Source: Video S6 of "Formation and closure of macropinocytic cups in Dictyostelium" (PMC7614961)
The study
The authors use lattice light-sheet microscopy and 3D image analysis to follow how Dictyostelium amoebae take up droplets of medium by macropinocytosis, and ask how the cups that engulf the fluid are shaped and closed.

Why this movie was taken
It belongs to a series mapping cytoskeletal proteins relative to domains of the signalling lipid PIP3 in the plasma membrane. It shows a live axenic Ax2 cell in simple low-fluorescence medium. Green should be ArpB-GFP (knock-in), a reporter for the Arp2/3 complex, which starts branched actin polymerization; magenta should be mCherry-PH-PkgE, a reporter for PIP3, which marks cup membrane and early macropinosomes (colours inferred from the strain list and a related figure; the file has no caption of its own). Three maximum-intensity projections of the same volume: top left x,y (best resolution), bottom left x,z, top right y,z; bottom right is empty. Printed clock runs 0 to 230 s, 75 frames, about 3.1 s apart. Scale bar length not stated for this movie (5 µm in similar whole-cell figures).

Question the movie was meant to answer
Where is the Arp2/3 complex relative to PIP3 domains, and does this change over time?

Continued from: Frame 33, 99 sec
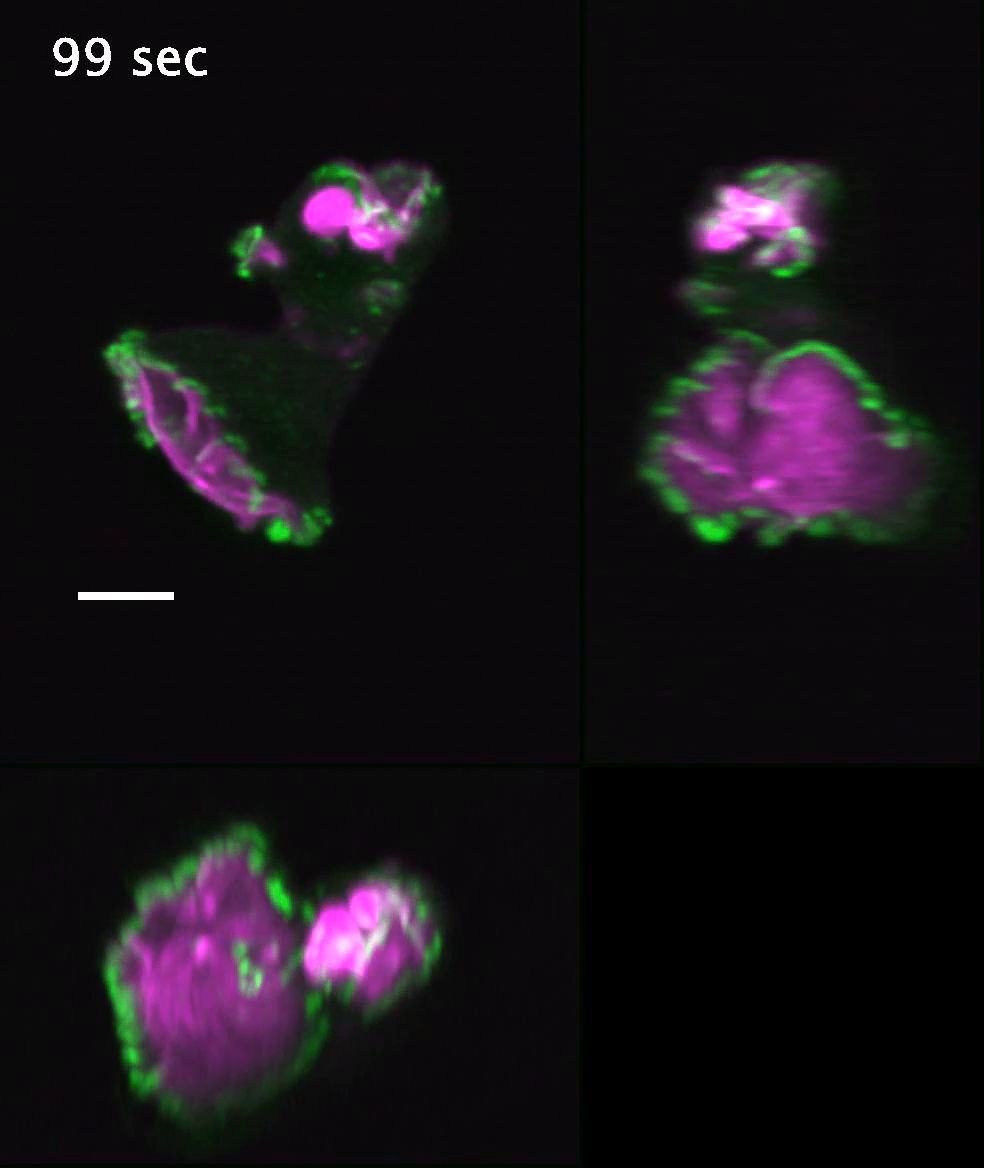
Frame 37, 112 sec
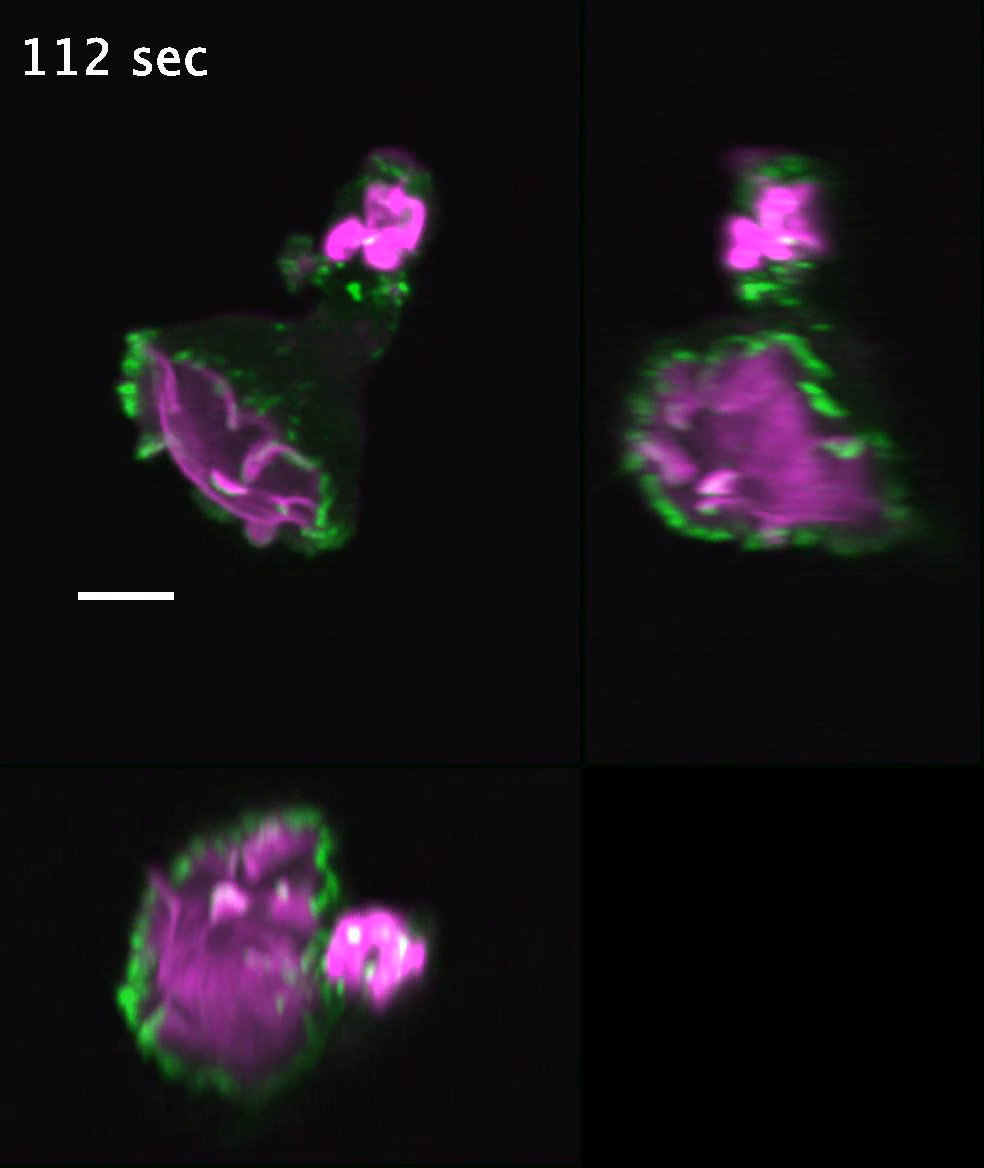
The cell is packing the middle domain's membrane into one tight, PIP3-rich cluster while Arp2/3 largely leaves it. The large round body shrinks and elongates, still bridged to the smaller one, and the adjoining folds brighten into a loop continuous with them. With no separate vesicle emerging, either compacted infoldings or tightly packed pockets could explain this. ArpB thins along these folds, leaving a few overlaps, while bright ArpB clusters build up from about 106 s just bodyward of the cluster, where PIP3 is low. These may be remnant actin patches or new cortical assembly.

The small side patch loses most of its PIP3 by about 109 s and keeps a fading ArpB remnant to about 112 s, so Arp2/3 outlasts the lipid by only a few seconds.

The opposite cup raises PIP3-rich ridges across its interior, some overlapping ArpB, while ArpB still borders the whole domain. Its side-view area has almost stopped increasing, so the cup is now being refolded from within more than extended at its rim. The curling ArpB line breaks into segments. In the stalled-wave model, a cup closes once its PIP3 domain stops spreading and actin keeps polymerizing at the same rim (PMC7616836). A small PIP3-bearing bulge protrudes beyond the cup's outer face, with little ArpB.

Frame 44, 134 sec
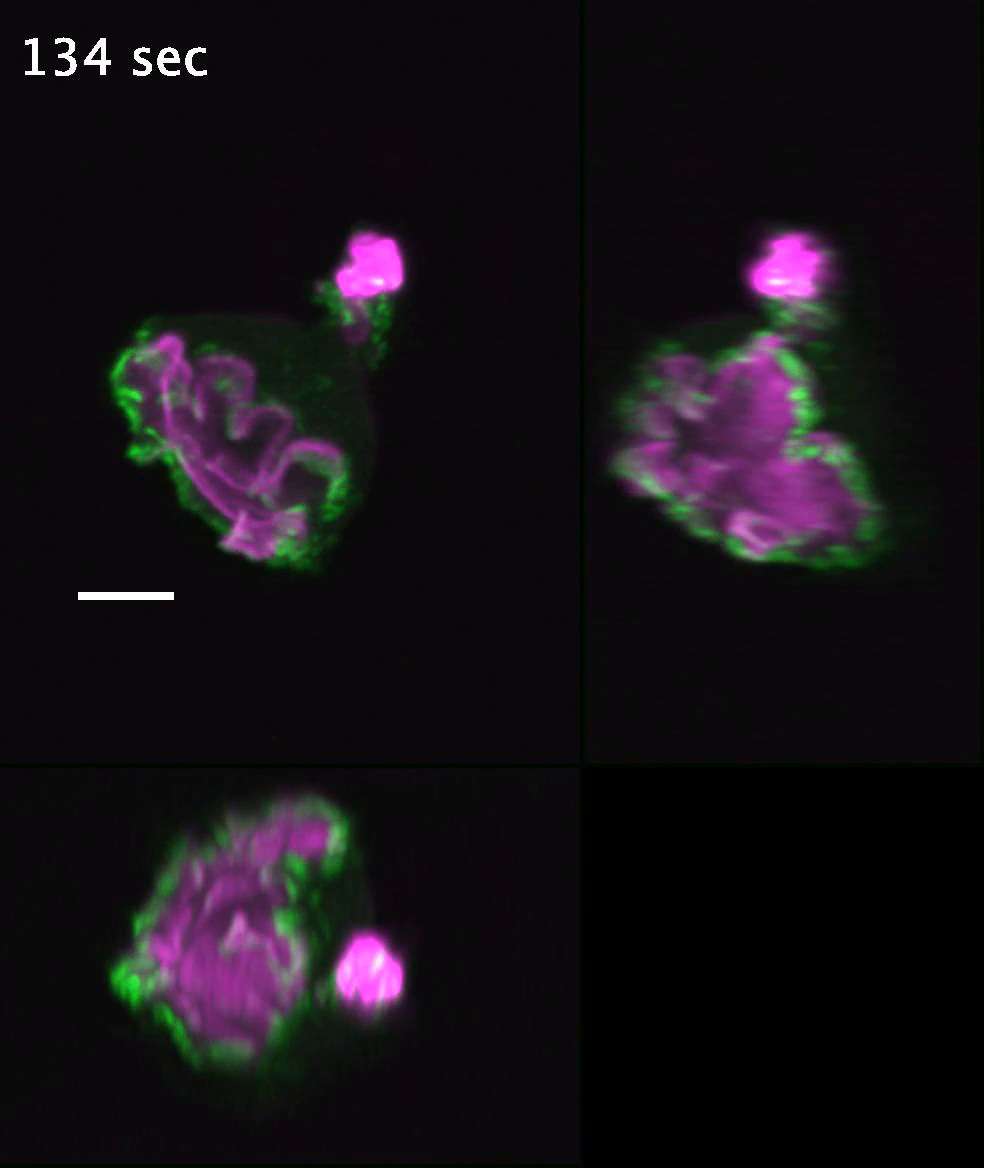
The cell is reshaping its large cup into pockets while the middle domain collapses toward the body. In the cup, the body-facing membrane deepens into three or so PIP3-lined loops bulging toward the cytoplasm, separated by ridges. ArpB lies along parts of these loops as well as at the border, so Arp2/3 probably helps fold the lining. It is especially dense along the free margin of the pocket at the cup's edge, whose outward side is still open. From about 127 s the ArpB-edged border also indents in both side views, leaving a hooked lobe. The rim may be starting to draw inward, but the cup remains open or at least unsealed. The bulge beyond its outer face turns from smooth to angular and PIP3-rich, with ArpB beside it, suggesting that it has become a ruffle.

The middle domain's lobe retracts and its folds fuse optically into one compact body. ArpB fades from its outer tip by about 131 s but persists bodyward, where a weak PIP3 fold appears. PIP3 saturates the display here, so crumpled cup membrane and tightly packed macropinosomes cannot be told apart.

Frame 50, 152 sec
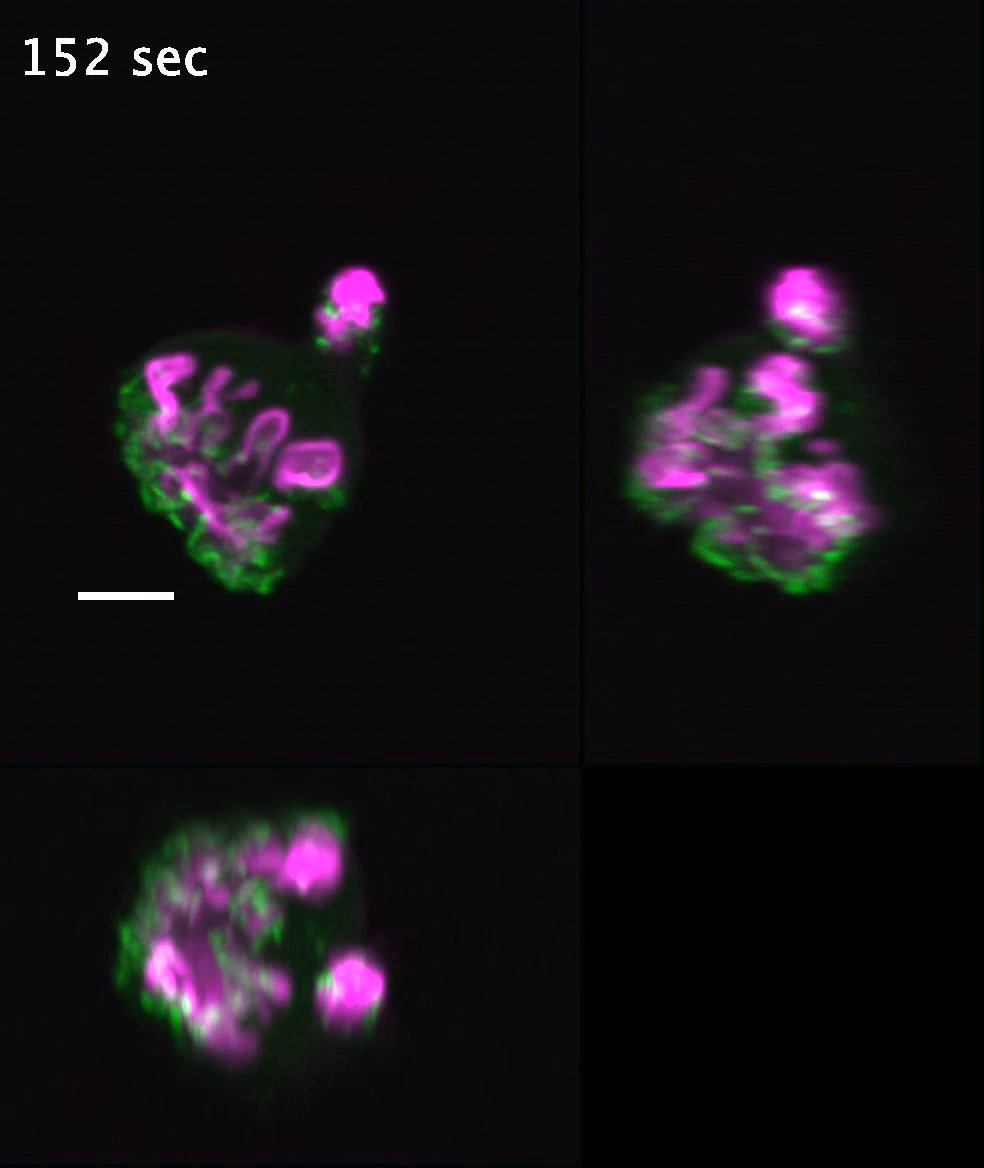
The large cup is now closing as several compartments, and its edge pocket gives the clearest view of Arp2/3 at a closing mouth. At 134 s this pocket is open outward, with ArpB on its free margin. Over 137–143 s the ArpB extends as a curved line across the opening, ending in a bright spot. The PIP3 outline closes just inside that line by about 146 s, and by 149 s the ArpB has pulled away and is fading. This looks like lip closure, for which other work finds the Arp2/3 activator SCAR/WAVE at the lip throughout (PMC7616836). PIP3 signal in the pocket then roughly doubles between 143 and 152 s, through membrane compaction or more lipid. In side view the hooked lobe correspondingly rounds into a bright body and loses its ArpB edge.

The neighbouring loop narrows into an elongated shape, and the broad PIP3 sheet breaks into separate bright bodies with dark gaps between them. Hidden necks could still connect them. Meanwhile ArpB on the cup's outer side spreads from a border into a mesh, so Arp2/3 stays at the surface while leaving the internalising membrane.

The outer ruffle loses much of its PIP3 but keeps ArpB. The middle cluster shrinks toward the body, its ArpB still mostly bodyward.

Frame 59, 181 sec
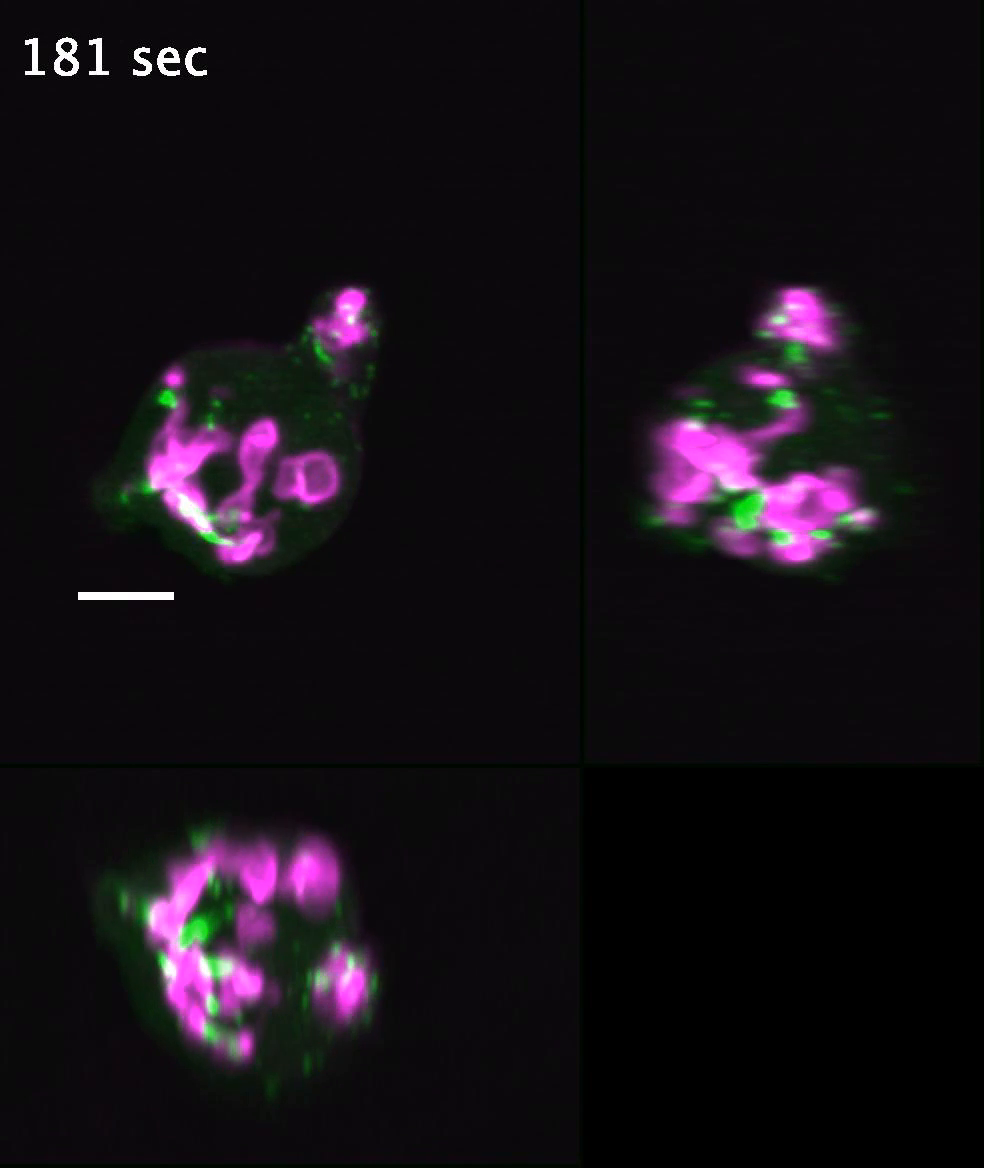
The cell is dismantling the branched-actin front of its large cup while keeping the PIP3 membrane it has gathered, the reverse of the order seen in several failed ruffles. The ArpB mesh on the outer side thins from about 156 s, loses most of its area between 168 and 180 s, and the scalloped border gives way to a smoother, rounder outline with one faint residual bulge. PIP3 stays bright on compartments that now lie inside that outline. This strengthens the case for closure: in other work SCAR/WAVE disappears quickly once a cup closes (PMC5154761), while PIP3 is still present on the newly released macropinosome (PMC7616836).

The edge pocket rounds into a clear-centred ring, the best macropinosome candidate, with a smaller loop beside it. Between about 165 and 177 s a bright PIP3 partition separates the two, with a small ArpB spot at its foot, so Arp2/3 may briefly return where compartments part. The neighbouring pocket stretches into a bulb on a stalk that appears to join the other folds, so some pockets may still be connected.

The remaining ArpB condenses into compact patches, including a strong one between PIP3 bodies from 168 s and a streak along the outermost PIP3 fold. These may be late seals or actin remnants. The middle cluster keeps shrinking, with ArpB puncta at its base.

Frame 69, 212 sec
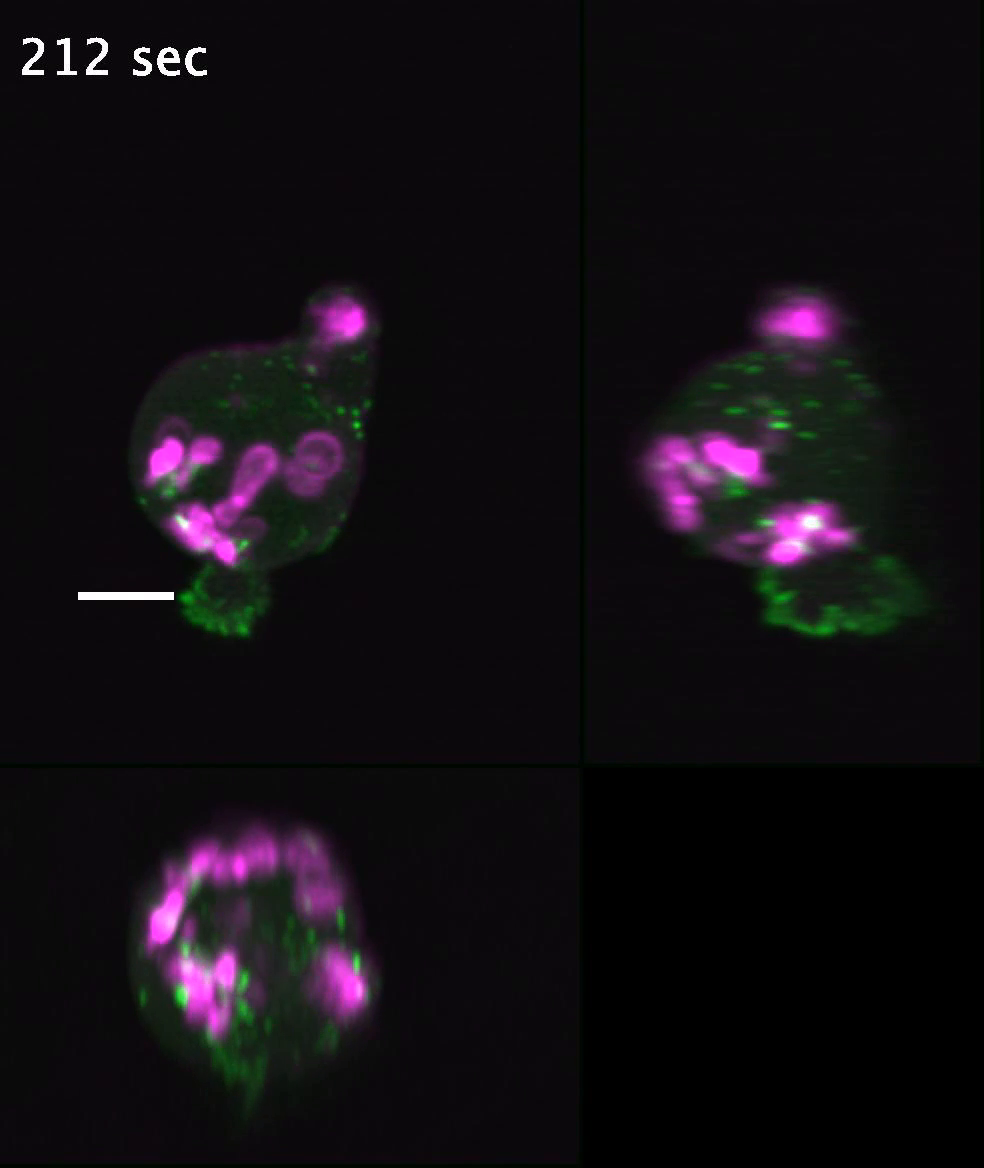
The cell is starting a new Arp2/3-rich protrusion without a visible PIP3 domain, while its gathered cup membrane breaks into compartments. The protrusion emerges beside the PIP3 bodies at about 187 s and enlarges steadily. ArpB is initially weak and diffuse, then forms a beaded edge by about 202 s. In side view it is broad, with a scalloped ArpB border around a dark interior, so it could be a pseudopod, a young ruffle that has not acquired PIP3, or a bleb that later assembled branched actin. In axenic cells pseudopods are a small minority of large actin structures and can be hard to tell from early ruffles (PMC5154761). Either way, Arp2/3 recruitment here does not need a detectable PIP3 patch.

In the former cup, the streak of ArpB along the outermost fold fragments and the strong patch between PIP3 bodies fades. The curved fold beside them gives way to a faint PIP3 ring by 202 s, which then dims, suggesting a young macropinosome losing PIP3. The edge candidate persists, and its smaller loop shifts around the larger ring between 202 and 209 s until they overlap, as separate vesicles could. The stalked bulb still looks connected. The middle cluster becomes compact and loses most of its ArpB. Small ArpB puncta scattered over the cortex may be clathrin-mediated endocytic sites.

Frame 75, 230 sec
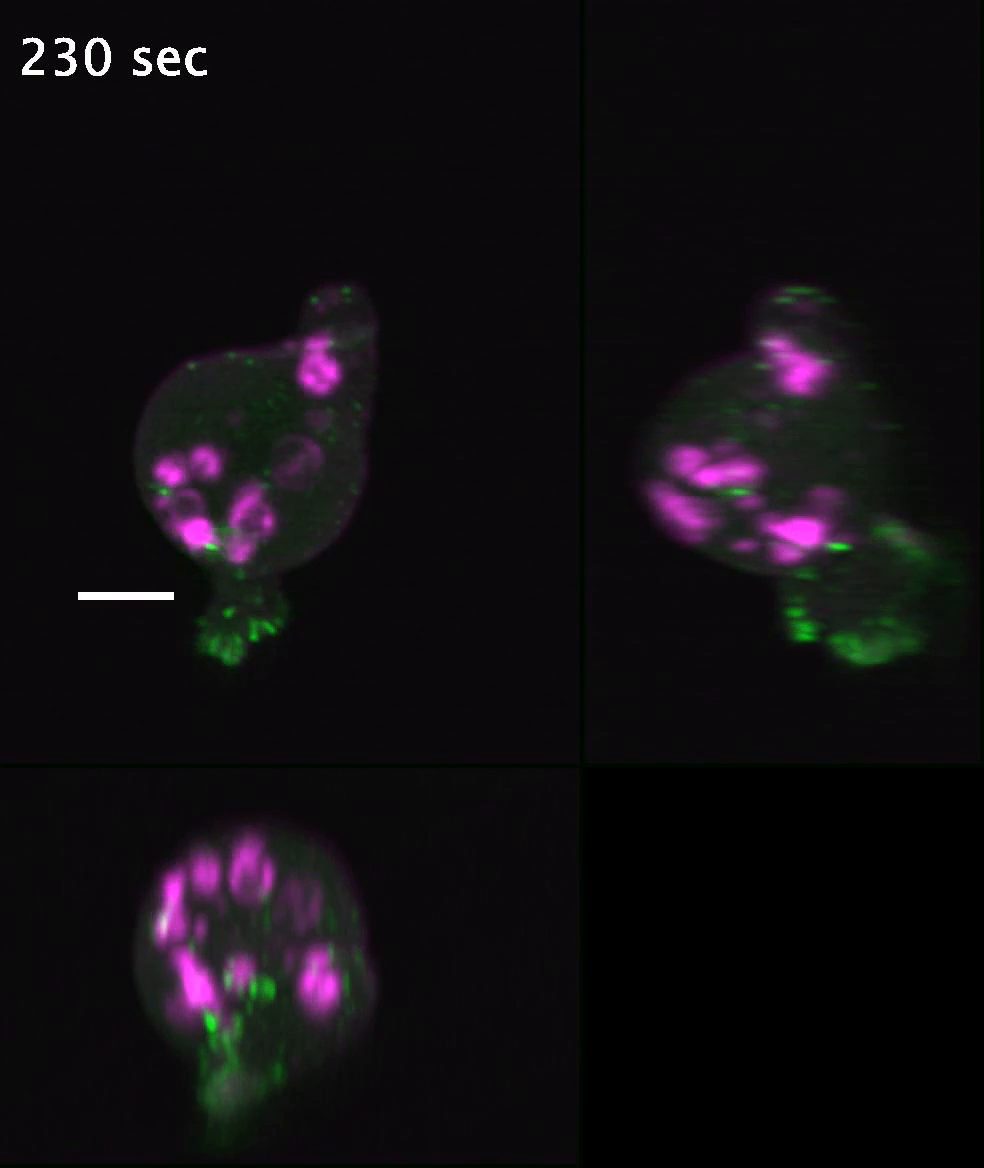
The cell now carries its gathered PIP3 membrane inward as separate compartments, the strongest evidence so far that macropinosomes have formed. The middle cluster leaves its lobe tip, slowly from about 224 s and then abruptly between 227 and 230 s, and resolves inside the body into a few small, round PIP3 bodies. Packed macropinosomes are therefore likelier there than crumpled cup membrane, though fine connections could remain. The emptied lobe keeps only a few ArpB puncta.

The edge rings lose most of their remaining PIP3 by about 221 s, within some 10 s, while staying in place and leaving a faint outline. This is expected when phosphatases convert PIP3 on sealed macropinosomes. Other compartments remain bright, so the rings that closed early appear to be further along. The stalked bulb shortens and rounds into ring-shaped compartments beside its neighbours, with only small ArpB patches left between them.

The protrusion keeps extending without detectable PIP3 along its front, its ArpB edge gathering into bright distal clusters. Across the movie, Arp2/3 borders growing cups, sometimes overlaps their lining, crosses the mouth of one closing pocket, and largely leaves membrane being internalised.

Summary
This axenic amoeba feeds by forming membrane patches rich in PIP3. Arp2/3 is recruited mainly around each patch, where the branched actin it nucleates probably pushes the rim outward. At 0 s the cell carries several ArpB-edged ruffles. From about 6 to 81 s these split and compete: some lose both reporters and retract, while the domain opposite the main ruffle spreads into a broad concave cup, roughly tripling in side-view area between 53 and 99 s. The cup then nearly stops spreading and its interior folds into pockets (112–134 s). ArpB crosses the mouth of the edge pocket at 137–143 s and its PIP3 outline closes by about 146 s; by 152 s the cup has become several separate-looking PIP3 compartments. ArpB thins from the outer face from 156 s and is mostly gone by about 180 s, while PIP3 remains on the gathered membrane, as expected if the cup has closed. A protrusion without detectable PIP3 emerges at about 187 s, with ArpB gathering at its tip. By 230 s round PIP3 bodies lie inside a rounded cell, and the edge rings have lost most of their PIP3 by about 221 s. They are probably macropinosomes, though no fluid marker proves sealing.

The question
The movie answers this largely, for one cell. During growth, ArpB forms a beaded band just outside the PIP3 domain, best seen at 99 s, where side views show it almost surrounding the large cup with only a few lines and clusters inside. It also overlaps PIP3 along folds and ridges (53, 99 and 134 s), but projection cannot show whether all of it lies on that membrane. The relationship does change. ArpB lines the open margin of the edge pocket, extends across its mouth as it closes (137–146 s), then separates and fades. On the cup's outer side it spreads into a mesh at 152 s, is mostly lost between 168 and 180 s, and is nearly absent from PIP3 compartments at 230 s. Arp2/3 therefore mainly borders growing cups, sits at the lip in the one closure seen clearly, and leaves internalising membrane. For the other pockets the moment of closure is not resolved.

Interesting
1. The order of loss seems to depend partly on fate. ArpB outlasts PIP3 by a few to about ten seconds in several failing ruffles (6–15, 28–40, 46–53 and 109–112 s), though not in all, while PIP3 outlasts ArpB as the large cup is internalised (152–180 s). In other work PTEN, which removes PIP3, lies on the membrane outside cups (PMC7616836), so sealing might briefly isolate PIP3 from it while ending Arp2/3 recruitment. Moderately sure of the order, less of the reason; test with a fluid dye, a PTEN reporter and many scored cups.

2. One large cup seems to give several compartments, after it stops spreading and ridges partly lined with ArpB subdivide it (99–152 s). A stall before closure fits the stalled-wave model (PMC7616836), and internal branching may let a cup close at several places. Projected area is only a rough measure of the domain. Moderately sure of the stall and subdivision, less of Arp2/3's role; test with segmented volumes, fluid dye and acute Arp2/3 inhibition during folding.

3. An ArpB-edged protrusion without detectable PIP3 grows from about 187 s, after most of the cup's outer ArpB has gone. It may be a pseudopod or a ruffle that has not acquired PIP3. Cups and such protrusions may compete for Arp2/3 or its activators. The sequence is clear, competition is a guess; test by imaging SCAR/WAVE with ArpB and by inhibiting PI3-kinase to see whether such protrusions increase.

